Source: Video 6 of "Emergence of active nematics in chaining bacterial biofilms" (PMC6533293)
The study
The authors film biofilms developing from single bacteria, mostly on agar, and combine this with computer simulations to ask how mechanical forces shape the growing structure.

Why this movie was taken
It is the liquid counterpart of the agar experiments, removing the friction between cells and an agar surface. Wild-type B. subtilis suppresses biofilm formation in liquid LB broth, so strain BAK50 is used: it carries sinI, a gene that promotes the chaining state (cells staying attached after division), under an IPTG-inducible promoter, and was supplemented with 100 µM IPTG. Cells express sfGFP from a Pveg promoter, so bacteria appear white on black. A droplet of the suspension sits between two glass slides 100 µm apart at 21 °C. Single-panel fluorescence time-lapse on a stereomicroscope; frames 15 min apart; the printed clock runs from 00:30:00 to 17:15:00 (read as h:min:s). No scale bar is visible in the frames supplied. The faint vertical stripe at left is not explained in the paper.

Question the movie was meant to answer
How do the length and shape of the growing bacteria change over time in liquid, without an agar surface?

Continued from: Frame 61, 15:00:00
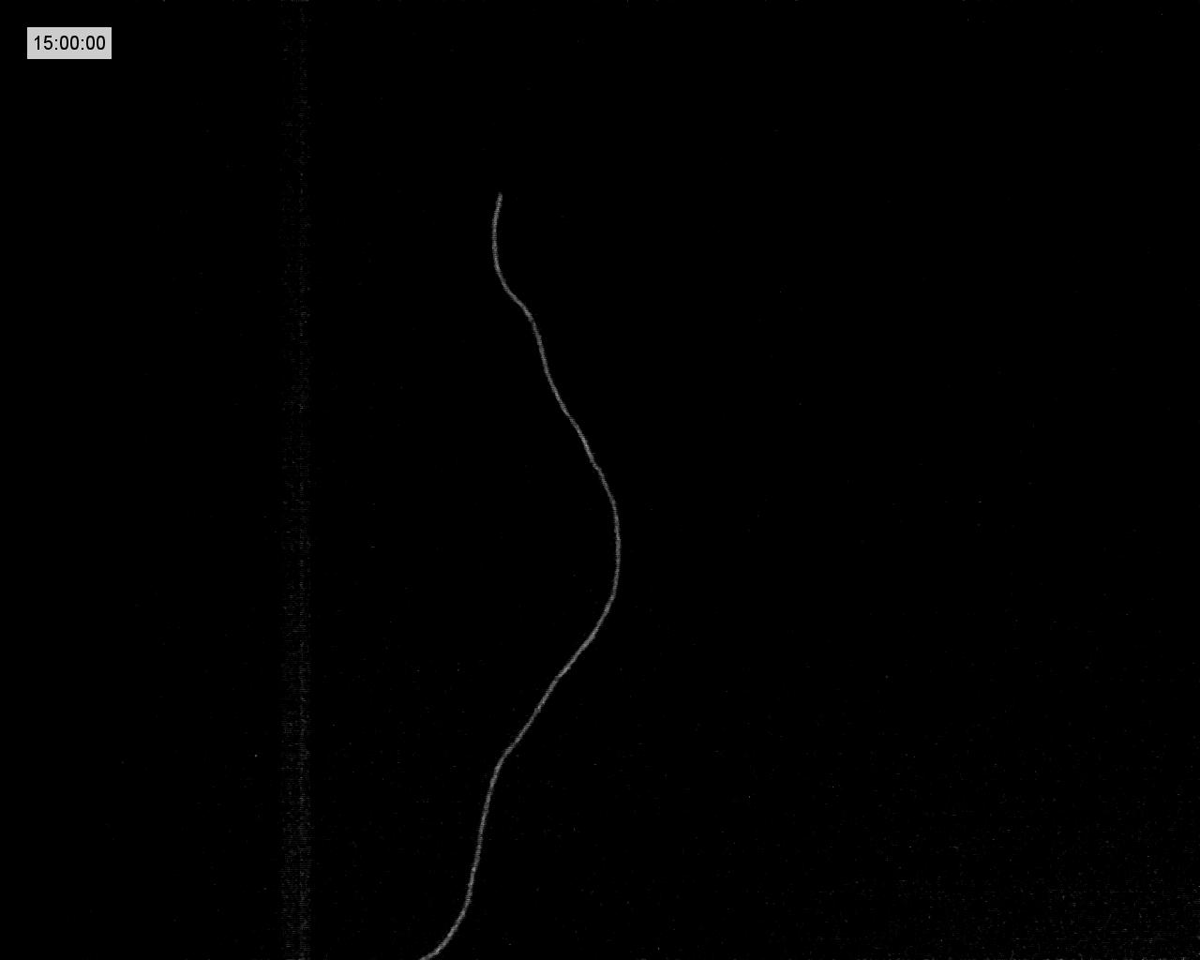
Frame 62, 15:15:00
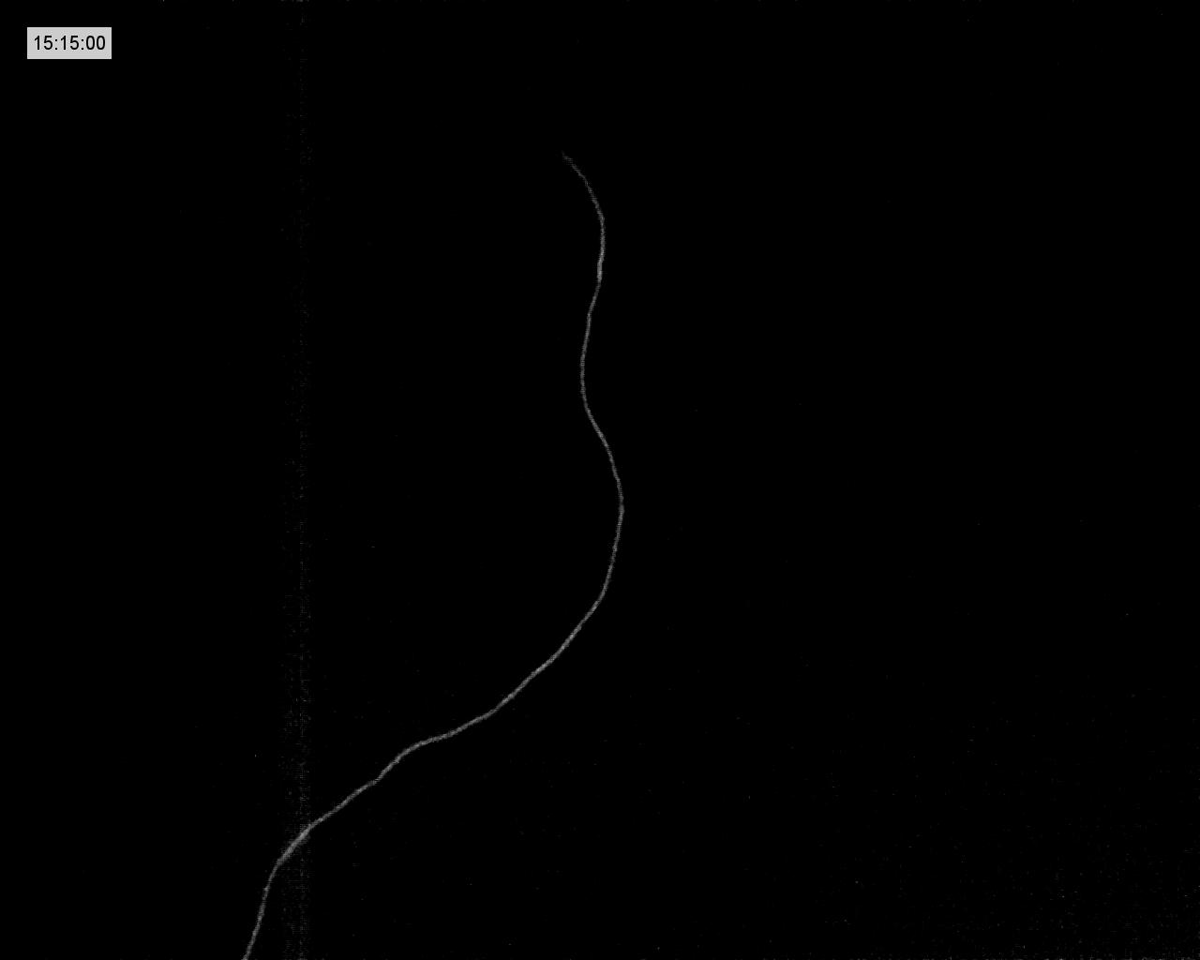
The chain's interior arch now deepens instead of flipping. It keeps its side and roughly its place, while its total turn grows from about 60° to about 85° as the stretch toward the field edge swings outward. Smaller alternating bends appear along that stretch. A bend that grows without reversing in the interior is what buckling predicts, but one interval of swinging arms is also what flow or unequal rolling would give, so it does not decide between them.

The free tip of the long arm behaves differently. It shifts sideways, turns by about 40°, and its curvature reverses as it becomes dim and thin, probably by tilting out of focus. Compression vanishes there, so rotation from growth-added twist remains the better guess for that end.

The visible contour gains roughly 15 to 17%, more than twice what growth alone should give in 15 minutes, so some chain has probably slid into view as the edge crossing moved, or levelled out. The visible filament stays continuous, consistent with daughters still joined.

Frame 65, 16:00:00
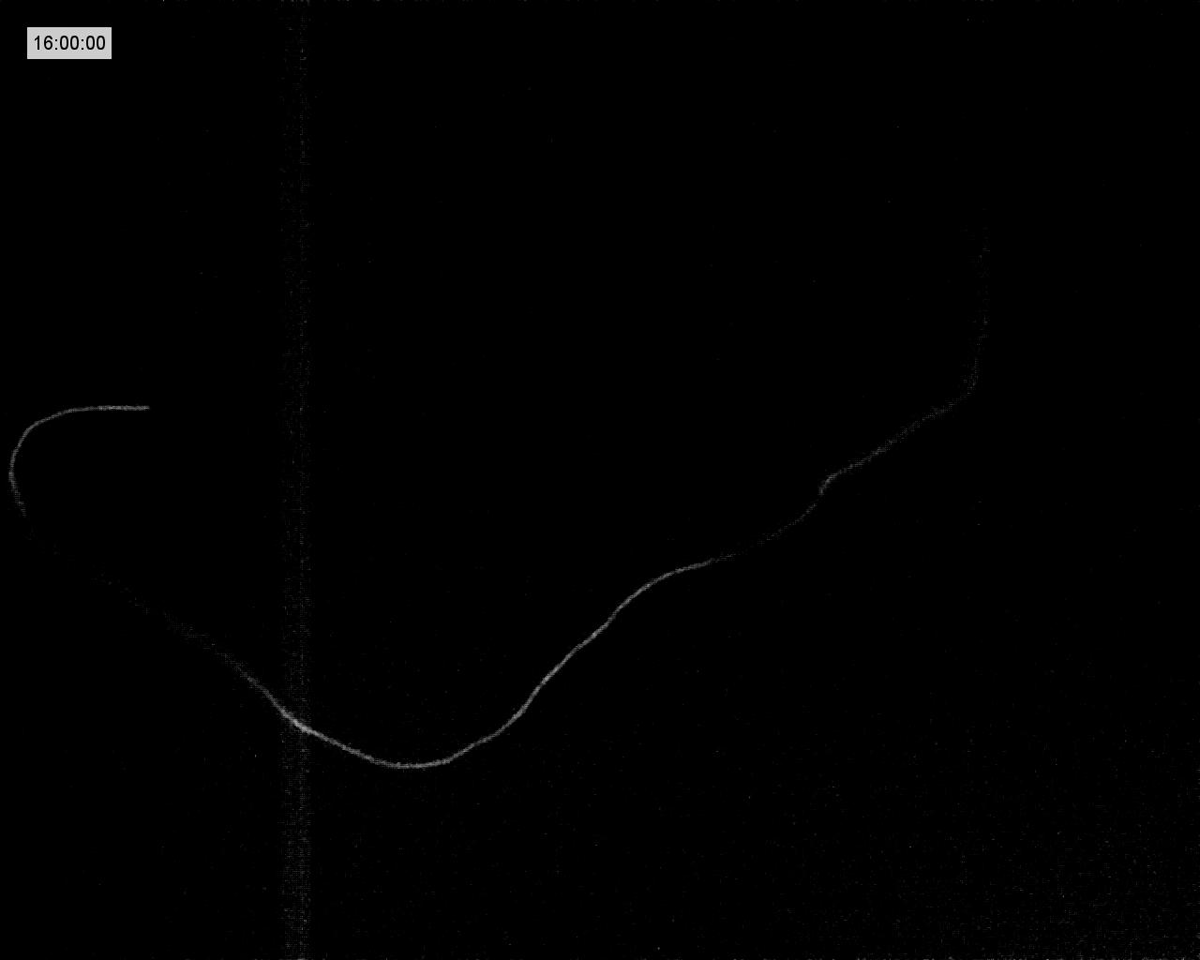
The chain is folding into a broad U, whose deepest bend now lies near the middle of its visible length. Between 15:30 and 15:45 the short-end arm swings up and back from the field edge, and the long arm leans outward. The bend keeps one sense of curvature, but lies nearly twice as far from the long arm's tip as at 15:15. Growth cannot carry it that far, so the arch I described did not simply deepen in place; curvature spread or shifted farther inward. Compression would peak there, but arms swung together by flow would also fold the chain near its middle.

By 16:00 a sharp hooked end appears, joined by a very faint stretch, probably the short end's free tip returning after leaving the field by 13:45. That favours an unbroken chain. The visible length rises about 55%, against roughly 24% expected from growth, mostly because of this return. Both arms pass out of focus, and each shows a bright blur at 15:45, probably steeply tilted segments. The hook suggests twist or flow rather than compression, which vanishes at a free end.

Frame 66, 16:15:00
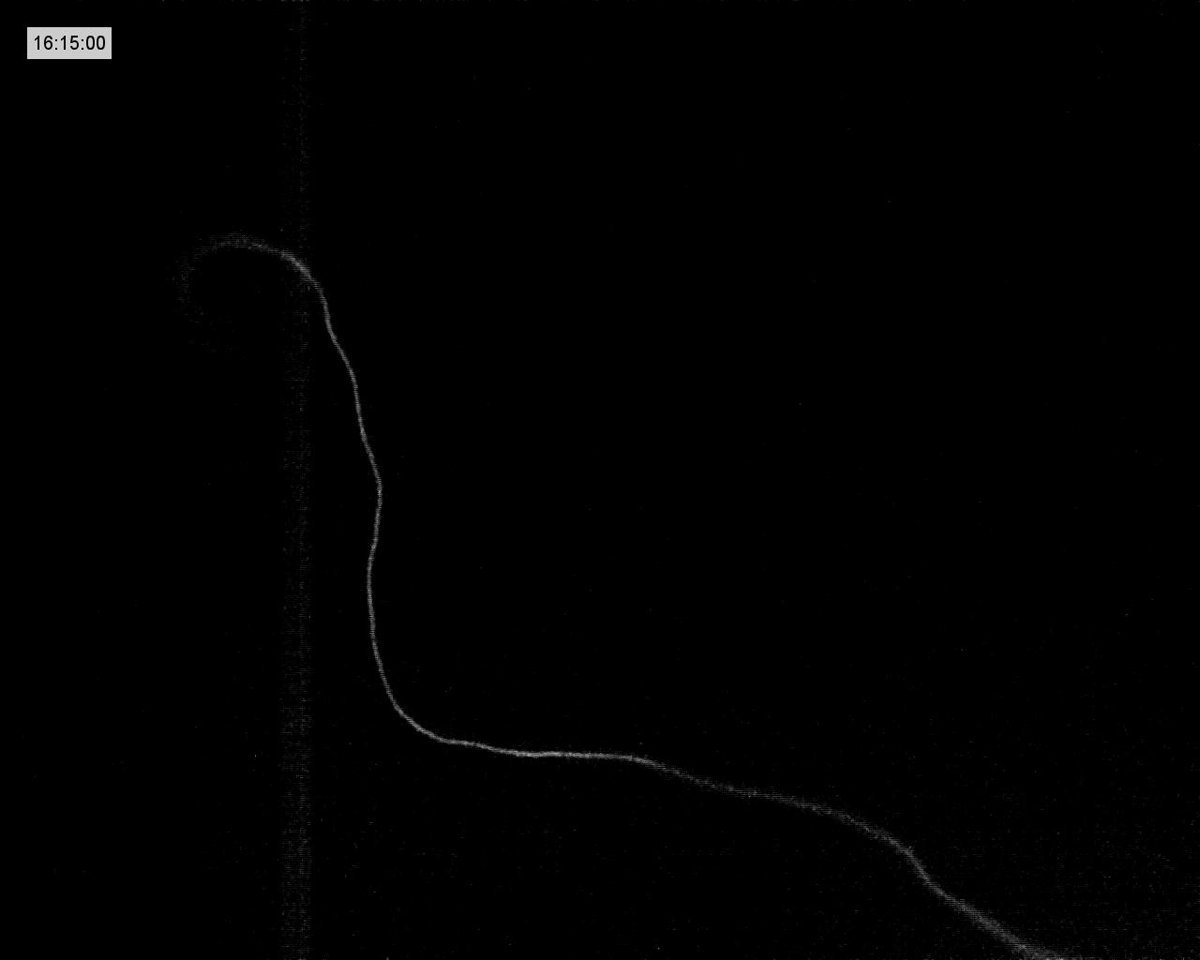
The chain turns nearly as a unit in the liquid: both arms beside the deep bend swing about 50° in the same rotational sense, while that bend hardly shifts and still turns through roughly 90°. The U therefore reorients and tightens little, so this interval adds little evidence for progressive buckling. Growth of about 7% cannot sweep the arms so far, and internal forces alone cannot exert a net torque on a free filament, so flow or contact with the glass probably contributes.

The short-end arm's hook reverses its curvature, and a small kink on the long arm also flips, at nearly the same distance from the deep bend. Both changes fit local rolling about the chain axis, plausibly from growth-added twist. The hooked tip blurs while the formerly faint stretch behind it sharpens, directly linking hook to bend and confirming the unbroken chain inferred at 16:00. The long arm now leaves the field, so total length cannot be measured.

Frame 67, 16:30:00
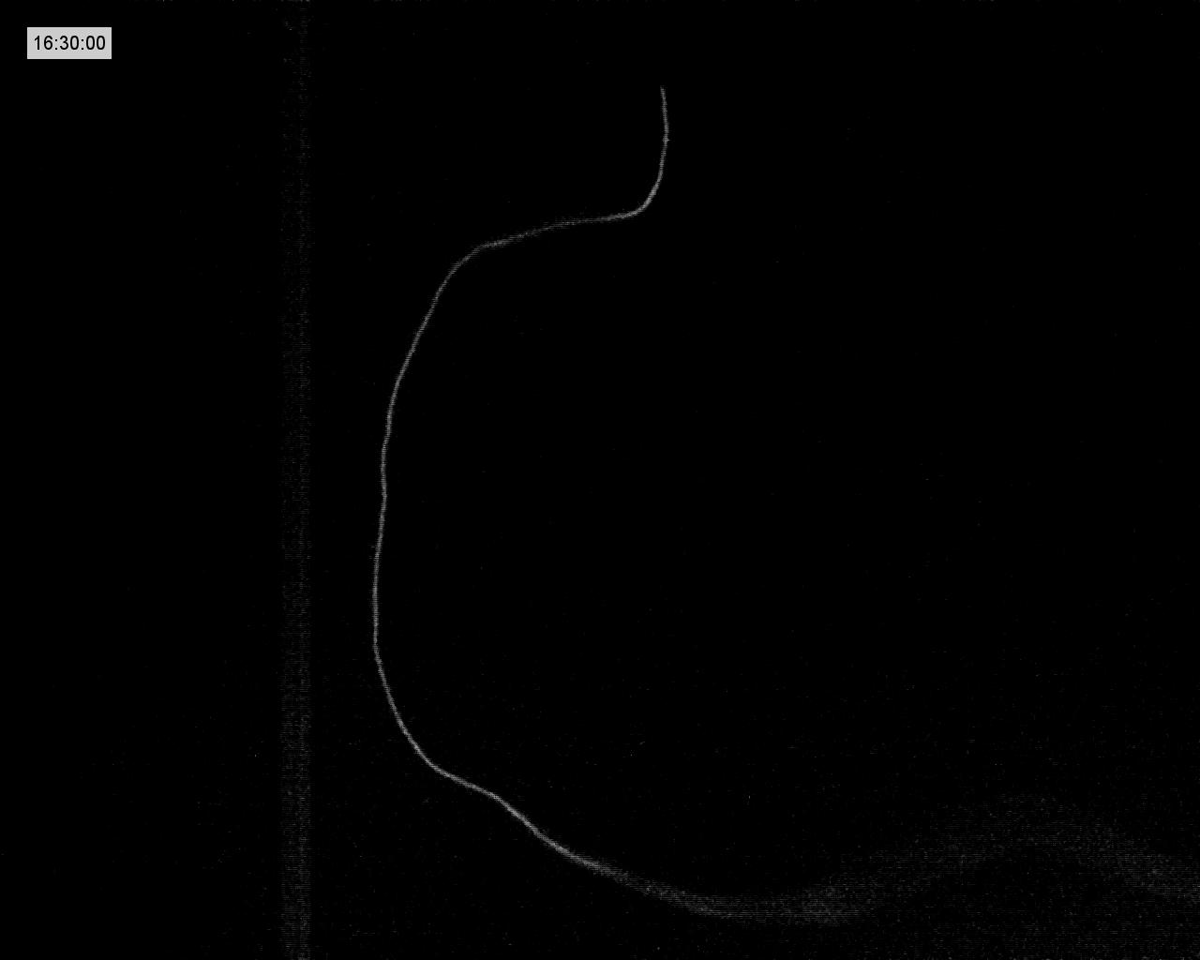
The chain no longer turns as a unit. The hooked short-end arm flips its end across while the deep bend relaxes into a wider arc. The bend's tight turn drops from about 90° to roughly 50 to 60°, and the rest of its curvature spreads along the long arm, giving a broad C. This loosening is not the tightening that steady drag-driven buckling would predict. It suggests that much of the curvature is elastic, although a set bend rolling partly out of the image plane would also look looser.

The hooked end, blurred at 16:15, returns sharp on the opposite side. Near the hook's base, curvature reverses, followed by a tight counterbend of about 80° before the tip. Growth-added twist rolling this arm is a plausible cause, with flow the main alternative.

The distant part of the long arm becomes very faint and broad, probably displaced in depth, and still leaves the field. The hooked arm appears about 20% longer, well above the 7% expected from growth, so part of it was probably tilted or too faint. The visible chain remains continuous.

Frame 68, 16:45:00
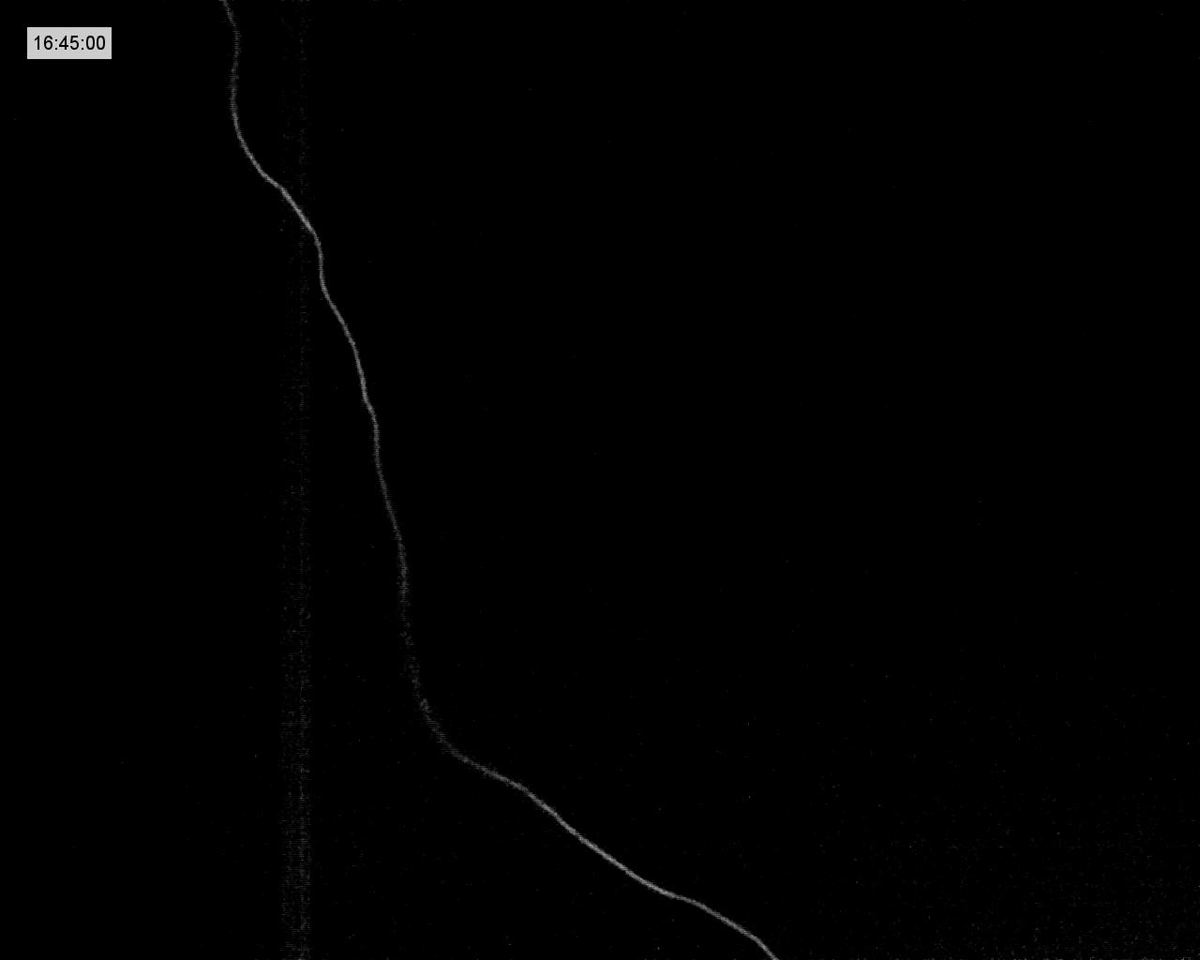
The chain opens out from its broad C into a long, shallow wave. That C spanned more than fifty founder widths of travel along the chain's own scale, probably more than the 100 µm gap could hide by rolling, so much of its curvature must have been elastic and could be undone within 15 minutes. The interior bend hardly moves and keeps a turn near 50 to 60°, while the arms swing outward in opposite rotational senses. Forces within the chain could drive opposing swings without any net torque, unlike the shared rotation at 16:15, though a shearing flow could also do it.

The hooked short-end arm's two opposing bends reappear shallower and with reversed curvature, about where they should lie along the chain. This again favours that arm rolling about its axis, plausibly from growth-added twist. The long arm comes into focus as the interior bend dims, so segments exchange depth. Small alternating bends along the hooked arm fit a shallow helix or short-wavelength buckling, but not one steadily tightening fold.

Both ends now lie outside the field, so growth cannot be measured. The visible chain stays continuous.

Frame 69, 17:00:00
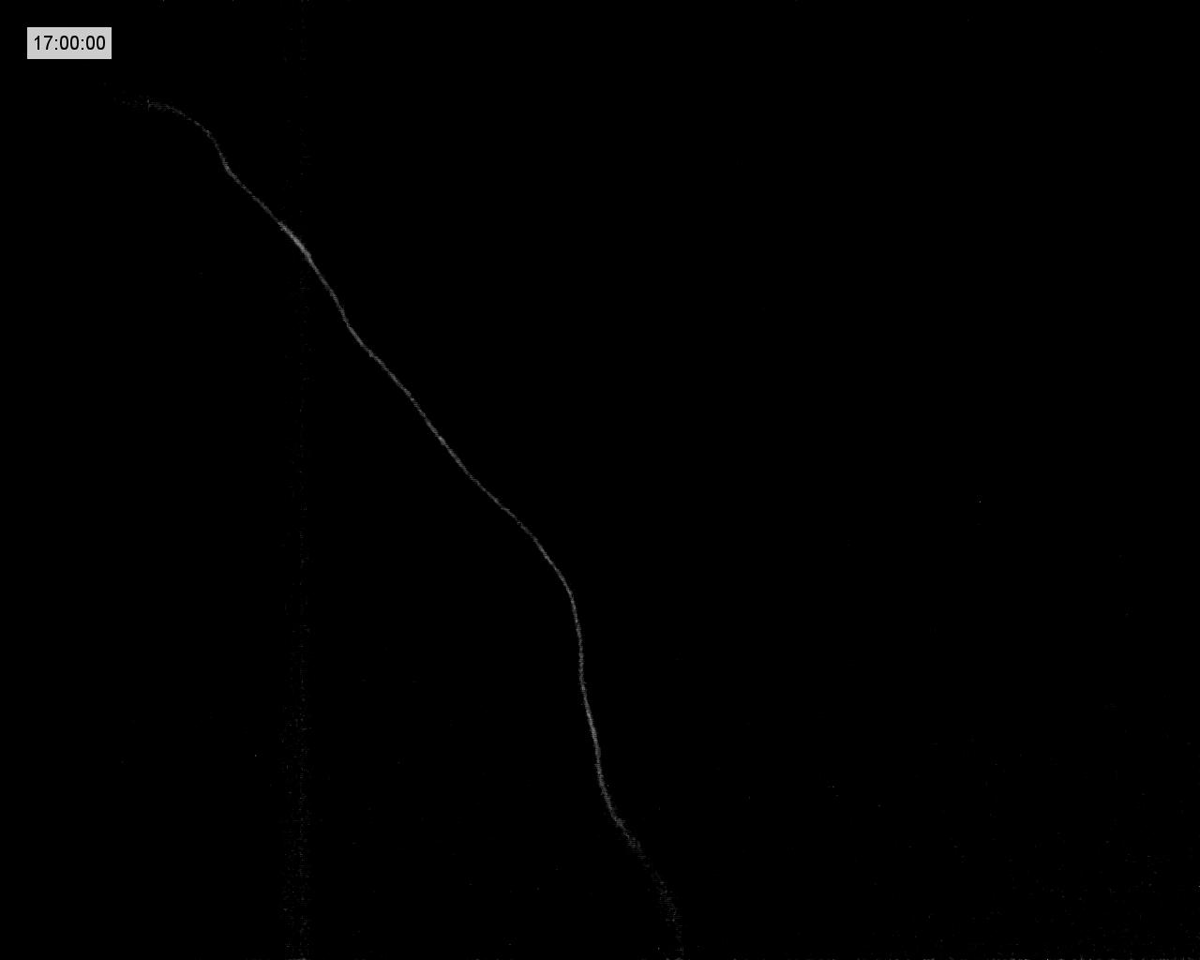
The chain's interior curvature reverses. The roughly 50 to 60° bend that carried over from the deep fold is gone, and at roughly the same part of the chain a bend of about 40° now turns the opposite way. With no landmarks along the filament, these may not be the same cells. The bend was dim and out of focus at 16:45 and returns sharp on the other side, as a curved stretch rolling half a turn would; elastic unbending and rebending could also do it. Either way, it did not tighten steadily as simple drag-driven buckling predicts.

The interior also shifts sideways while the arms again swing in opposite rotational senses, the long arm by about 40° and the hooked short-end arm by about 20°. Formerly blurred interior cells sharpen as the far stretch of the long arm fades, so segments again exchange depth. Together this favours an irregular, three-dimensional coil rolling with growth-added twist, although shear flow could do the same.

The hooked end returns to view very faintly, probably tilted out of focus. The long arm still leaves the field, so the shorter visible length says nothing about growth. The visible chain remains continuous.

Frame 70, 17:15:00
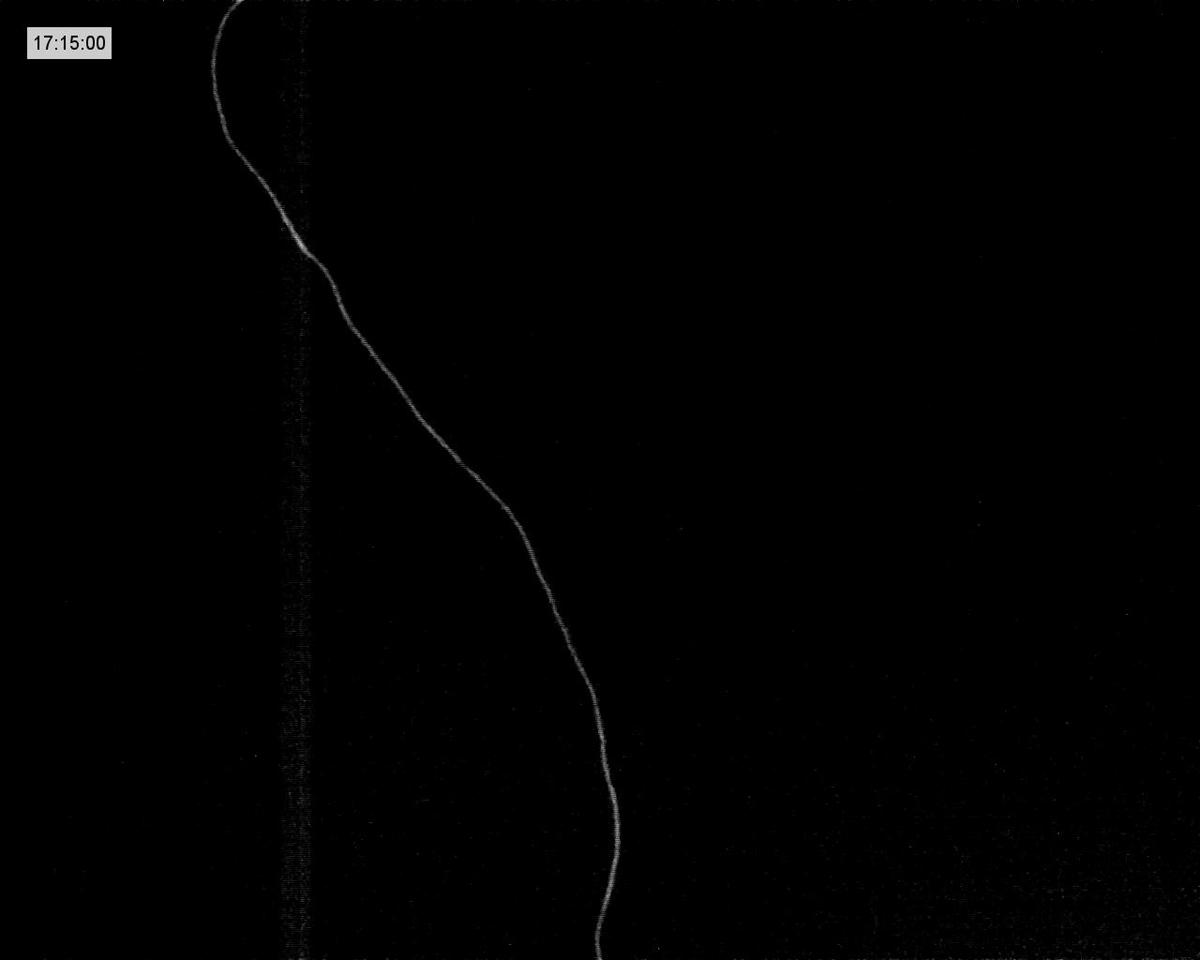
The chain's ends change most while much of its interior holds position, so segments are still moving semi-independently. The hooked short-end arm flips its curve to the opposite side and returns from very faint to sharp, leaving the field. The long arm also sharpens and, near the field edge, bends the opposite way. The stretch between the hook and the interior bend barely shifts. These separate reversals with returns from depth fit unequal rolling of an irregular helix, probably from growth-added twist, though flow remains possible.

The interior bend keeps its sense but loosens from about 40° to roughly 20 to 25°, with gentler curvature spread along the long arm, so again no fold tightens progressively.

Both ends are outside, so final length is unknown. Overall, the founder lengthened roughly thirty- to fortyfold by 13:00, nearly exponentially, changing from a straight rod to a flexible, visibly unbroken chain whose bends reverse and loosen. The movie does not separate twist from flow, and it shows no localized fold of the kind that buckling would tighten.

